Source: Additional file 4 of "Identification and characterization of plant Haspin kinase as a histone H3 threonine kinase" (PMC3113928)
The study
Haspin kinases are mitotic kinases known from yeast and animals. The authors look for the Haspin of Arabidopsis thaliana (AtHaspin), test its kinase activity, and follow where the protein is in living tobacco BY-2 cells and in Arabidopsis plants.

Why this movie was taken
It is part of the time-lapse description of AtHaspin within cells of the intact plant. It shows living root tip cells of transgenic Arabidopsis (Columbia background) expressing AtHaspin fused to GFP under its native promoter (1672 bp upstream of the start codon); no treatment is mentioned. Single panel, greyscale; brighter means more AtHaspin-GFP signal. No separate DNA, microtubule or cell wall marker is described for this movie. Magenta arrowheads mark cells the authors identify as mitotic. Images were taken every 90 s with a 100x objective, about 43 min in total; the printed clock is h:min. Playback 5 frames per second. No scale bar is visible in the frames supplied; the exact microscope used for this movie is not stated.

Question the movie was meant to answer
Where is AtHaspin-GFP within root tip cells, and does its distribution change over time in dividing cells?

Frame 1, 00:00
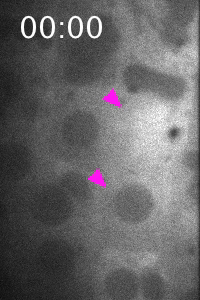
Root tip meristem cells are small and rich in cytoplasm, with large central nuclei, and they divide repeatedly to supply the growing root. Each division condenses the chromosomes, dismantles the nuclear envelope, separates the chromatids on a spindle and builds a cell plate between the daughters. In animals and yeast, Haspin phosphorylates histone H3 at threonine 3, a mark that helps bring the Aurora-containing chromosomal passenger complex to centromeres. AtHaspin-GFP, driven by its native promoter, lets us ask where the plant kinase resides and whether it moves as cells divide.

At the start, AtHaspin is mostly spread through the cytoplasm and scarce inside the nuclei, which are probably the large, round, dim bodies seen in many cells. The lower marked cell still has such a body with a clear boundary, so its nuclear envelope is probably intact, as in interphase or prophase. The upper marked cell shows diffuse signal with no nuclear outline; its envelope may already have broken down, or its nucleus may lie out of focus. The small dark spot and the elongated dark body nearby could be vacuoles, though the latter might be a nucleus. Without a DNA marker, neither cell's stage is certain. Brightness differences across the root may reflect depth as well as expression.

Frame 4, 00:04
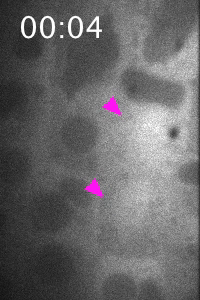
The lower marked cell enters prometaphase: its nuclear envelope most likely breaks down, and AtHaspin floods into the space that had kept it out. The round nucleus is still sharply bounded at 00:01 but has lost its outline by 00:03, so the barrier fails within about one 90 s interval. Filling is not quite finished then: a small core is still about 8% dimmer than the zone around it at 00:03 and has evened out by 00:04. AtHaspin may reach the middle last, or the nucleolus or condensed chromatin may briefly keep it out. Neighbouring nuclei keep their outlines while the tissue drifts slightly, which argues against a general loss of focus. The cell was therefore probably in late prophase at the start.

By 00:04 the former nuclear region is slightly brighter than the cytoplasm around it. AtHaspin may be binding to the chromosomes or the forming spindle, or the spindle region may simply hold more cytosol because it excludes vacuoles and other organelles. No chromosome-shaped signal is resolved.

The upper marked cell keeps its bright, diffuse centre. Its resemblance to the lower cell strengthens the idea that its envelope had already broken down.

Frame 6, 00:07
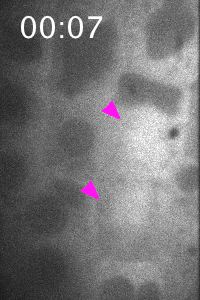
The lower marked cell is probably organising its spindle in prometaphase. AtHaspin, which spread into the former nuclear region when the envelope broke down, now stands out there as a more compact bright zone, clearer at 00:07 than at 00:04, and the nuclear outline has not returned. That fits either AtHaspin binding spindle components or protein-rich cytosol filling a region from which organelles are excluded; without a microtubule or DNA marker these cannot be separated. AtHaspin still shows no band or paired dots that would mark a metaphase plate or centromeres.

The upper marked cell keeps its strong central signal, with no sign of chromatid separation. The elongated, AtHaspin-poor body beside it bends between 00:06 and 00:07, becoming concave where it faces the bright zone. It is evidently deformable, perhaps pressed by the mitotic region, though a slight focus change could contribute. Bending does not settle whether it is a vacuole or a nucleus. Nearby interphase-like nuclei continue to exclude AtHaspin.

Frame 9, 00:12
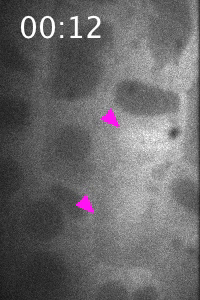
The upper marked cell is reorganising its mitotic interior. AtHaspin's broad central zone holds through 00:09, contracts by 00:10, and by 00:12 is a shorter, transverse, diffuse band close to the elongated AtHaspin-poor body. That body loses its concavity and bulges toward the band, consistent with the mitotic apparatus no longer pressing on it. Small AtHaspin-poor bodies, probably vacuoles, also become visible on the opposite side of the band. The cell may be passing from spindle to early phragmoplast, but spindle rotation or a change in optical section could look the same; no separated chromatids or cell plate are resolved.

The lower cell keeps a diffuse AtHaspin-rich centre without a nuclear outline, so it is probably still in mitosis. Its contrast falls slightly, but bleaching or focus could explain that.

The small dark spot stays fixed while the tissue drifts, so it is probably an optical speck rather than a vacuole, as suggested earlier.

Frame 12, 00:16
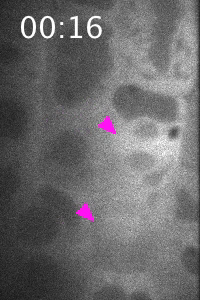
The upper marked cell is most likely in telophase, rebuilding two daughter nuclei that shut AtHaspin out again. At 00:13 a faint AtHaspin-poor patch can be made out on each side of the bright band, the one beside the elongated body partly blending with its edge. Both are plain by 00:15, and by 00:16 they are distinct ovals. Their simultaneous, paired emergence favours re-forming nuclei over vacuoles drifting into focus: exclusion would return as new envelopes close around the separated chromatids, although the chromatin itself may also exclude the kinase. The smaller body beyond the pair was already present and is probably a vacuole.

The AtHaspin-rich band now lies between the nuclei, where a phragmoplast would build the cell plate, which supports the earlier spindle-to-phragmoplast reading. AtHaspin may associate with the phragmoplast or simply fill organelle-poor cytosol. The elongated body is indented again beside one new nucleus, making a vacuole in the same cell more likely.

The lower cell lags, its diffuse centre still showing no nuclear outlines.

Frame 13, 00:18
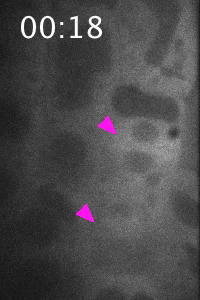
The upper marked cell is consolidating its two daughter nuclei, which exclude AtHaspin more strongly. Both AtHaspin-poor ovals are slightly larger, rounder and better bounded at 00:18 than at 00:16, as expected if closed envelopes keep the kinase out while the chromatin decondenses and the nuclei swell. AtHaspin still fills the gap between them, most strongly toward one side of the cell, but no narrow line marks a cell plate. The whole field dims together, so the weaker band is not evidence that AtHaspin is degraded or leaves the phragmoplast region; illumination, bleaching or focus is more likely.

The lower cell may now be starting the same step. A faint AtHaspin-poor patch appears at one edge of its diffuse bright zone, resembling the faint patches beside the upper cell's band at 00:13. It could be a first daughter nucleus, but a vacuole is possible, and a partner on the opposite side would be needed to support telophase.

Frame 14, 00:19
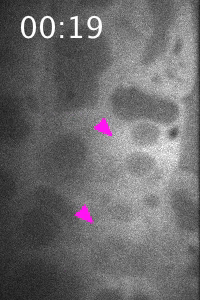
The upper marked cell's daughter nuclei continue to reassemble and swell, keeping most AtHaspin out. Each AtHaspin-poor oval is slightly larger and rounder than at 00:18, with a clearer rim, and the upper one sits in the indentation of the elongated body. Both nuclei are less dark than that body, so they may retain some AtHaspin, though haze from above and below small nuclei could add signal. The contrast supports the elongated body being a vacuole.

AtHaspin stays concentrated between the nuclei, strongest toward one side, with still no thin line of cell plate resolved. The whole field brightens again, so the dip at 00:18 was a reversible imaging effect, not bleaching or AtHaspin loss.

In the lower cell, the AtHaspin-poor patch persists as a flattened oval beside the bright zone. The opposite side is only vaguely dimmer, without a bounded partner, so telophase remains plausible but unproven.

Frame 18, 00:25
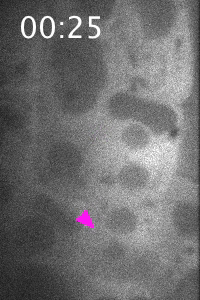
The lower marked cell now appears to reach telophase. The AtHaspin-poor patch seen earlier grows into a round, bounded nucleus, and from 00:21 a smaller, fainter partner appears across the AtHaspin-rich zone. This supplies the pair missing at 00:19, although a vacuole cannot be excluded for the weaker one, which may also lie partly out of focus. If it is a nucleus, AtHaspin exclusion returns to both daughters about 18 min after envelope breakdown near 00:03.

The upper cell's daughter nuclei move steadily apart, their centre spacing increasing by about a third, and become rounder. Whole-tissue drift would not separate them; the growing phragmoplast or cytoskeleton-driven migration probably does. AtHaspin remains concentrated in the widening gap, strongest toward one side, without resolving a cell plate. The authors no longer mark this cell at 00:25, consistent with nuclear division being over, though cytokinesis may continue. The elongated body curves closely around the nearer nucleus, again behaving like a deformable vacuole.

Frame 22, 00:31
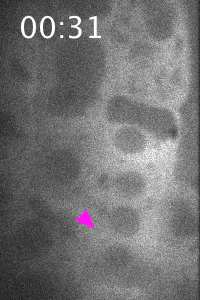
Both division figures are now in late telophase, and their daughter nuclei keep separating while continuing to exclude AtHaspin. In the lower marked cell, the weak partner roughly doubles in outlined area to become a broader, darker body about three-quarters the size of its sister, and their spacing grows by about a sixth. This strengthens the reading of two re-forming nuclei rather than one nucleus and a vacuole, although its edge is still soft and probably partly out of focus, so part of the growth may be focus.

The upper cell's nuclei separate by only about an eighth, much more slowly than before. The one beside the elongated vacuole-like body enlarges by roughly a quarter, while the other hardly changes. Nuclear import and chromatin decondensation probably drive the growth. AtHaspin still fills the space between the upper nuclei, strongest toward one side, but no cell plate is resolved.

In the cell above, small AtHaspin-poor bodies change shape and position within single 90 s intervals, as mobile vacuoles would, unlike the steadily positioned nuclei.

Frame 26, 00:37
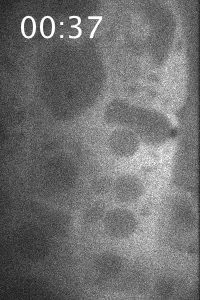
Both marked cells have probably finished nuclear division, and their daughter nuclei are settling into interphase while still excluding AtHaspin. The authors drop the lower cell's arrowhead by 00:33. Its nuclei keep moving apart, their spacing growing by roughly 15%, and the one nearer the other division gains a clearer rim. The upper pair hardly separates further, which fits a division a few minutes ahead whose nuclei have nearly reached their resting positions.

AtHaspin stays cytoplasmic and strongest on one side of the upper pair's gap. No thin cell plate line appears, so completion of cytokinesis cannot be judged.

The elongated body grows a rounded lobe past the adjoining nucleus, moulding around it as a soft vacuole would. Small AtHaspin-poor bodies beside the daughter nuclei become broader or more visible, perhaps vacuoles re-expanding or entering focus. In the cell above, an oval body becomes a tapered crescent, suggesting a deformable vacuole rather than a round nucleus.

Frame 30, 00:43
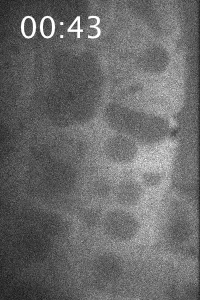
The two divisions have reached an interphase-like arrangement, with AtHaspin cytoplasmic and still excluded from the daughter nuclei, while the upper cell loses much of the AtHaspin excess between its nuclei. The gap was about a fifth brighter than neighbouring cytoplasm until about 00:36, but only about a tenth brighter from 00:39 to 00:43. The phragmoplast region may be dispersing and organelles returning to it; a depth change could contribute. Neither pair separates appreciably further, so the nuclei have probably reached their resting positions. The lower nucleus of the upper pair fades slightly and its outline shrinks at the end, but its sister's does not, so a slight depth change is more likely than AtHaspin entry. A small AtHaspin-poor body beside that nucleus becomes distinct from 00:39, probably a vacuole enlarging or coming into focus. An oblique AtHaspin-rich streak crosses the gap only at 00:40, perhaps a cytoplasmic strand. No persistent cell plate line is resolved, so completion of cytokinesis remains unproven.

The cell above remodels faster: its AtHaspin-poor crescent persists until 00:40, shortens to a squat oval by 00:42 and is nearly round at 00:43. A vacuole rounding up or changing its connections could do this, although another part of it may have entered focus. The large dark body nearby also becomes less regular, so its earlier nuclear label should be tentative.

Overall, AtHaspin entered the former nuclear space during mitosis and was excluded again afterward; specific chromosome or spindle binding was not resolved here.

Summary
Root meristem cells keep AtHaspin in the cytoplasm and largely out of interphase nuclei, so the kinase meets most of the nuclear space only when mitosis opens it. In the lower marked cell, the nucleus was bounded at 00:01 but lost its outline by 00:03, most likely through envelope breakdown, and AtHaspin filled the former nuclear region by 00:04. The upper cell was probably already in mitosis. Its AtHaspin-rich centre narrowed to a transverse band by 00:12, and paired AtHaspin-poor bodies emerged beside the band, faint at 00:13 and plain by 00:15. These were distinct at 00:16 and larger and rounder by 00:18, as expected of re-forming daughter nuclei. The lower cell produced its first such body at 00:18 and a fainter partner from 00:21. Both pairs then swelled and moved apart, probably driven by the phragmoplast or cytoskeleton, until separation slowed after about 00:31 in the upper cell and 00:37 in the lower. The AtHaspin excess between the upper daughters roughly halved between 00:36 and 00:39. At 00:43 all four nuclei still excluded AtHaspin. Neither spindle nor cell plate was resolved.

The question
The movie answers this partly. AtHaspin's distribution clearly changes with division. It is cytoplasmic while the nucleus is intact (lower cell, 00:00 to 00:01), occupies the former nuclear region after probable envelope breakdown (00:03 to 00:12), and is excluded again from daughter nuclei (upper cell, 00:13 to 00:18; lower cell, 00:18 to 00:31; both at 00:43). It is also enriched between the upper daughters until about 00:36. The movie does not show whether AtHaspin binds chromosomes, centromeres, spindle or phragmoplast, because no discrete structure stands out and organelle-poor cytosol could look equally bright. In the companion tobacco BY-2 movie, which has a tubulin marker, AtHaspin likewise floods in as the nucleus opens, fills the spindle region diffusely while tubulin shows fibres, and is later bright in the phragmoplast region. That supports the staging here but does not settle binding. Stages in the root are inferred without DNA or microtubule markers, from only two divisions.

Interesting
1. AtHaspin seems largely barred from the nucleus until the envelope opens, whereas human Haspin is already nuclear in late G2 and its histone mark forms before envelope breakdown (PMC5223110), and fly Haspin is found at the nuclear lamina (PMC7428214). Plants may restrict its access to chromatin by location. I am fairly confident of the exclusion, but not of its mechanism, and a small nuclear pool could hide in the haze. Blocking nuclear export, or adding a nuclear localisation signal and staining for H3 threonine 3 phosphorylation, would test this.

2. The two divisions lie close together along the root and re-form their nuclei about 5 to 8 min apart. They might be sister cells sharing cell-cycle timing, but two divisions could coincide by chance and the cell borders are unclear. Longer imaging with histone and membrane markers, tracing lineages, would tell.

3. The elongated AtHaspin-poor body indents beside the mitotic region, rebounds by 00:12, then moulds around a daughter nucleus. It is probably a vacuole yielding to the division apparatus, perhaps in the same cell. I am moderately sure it is soft, less sure of its identity. Tonoplast, DNA and microtubule markers, with cytoskeletal inhibitors, could test this.

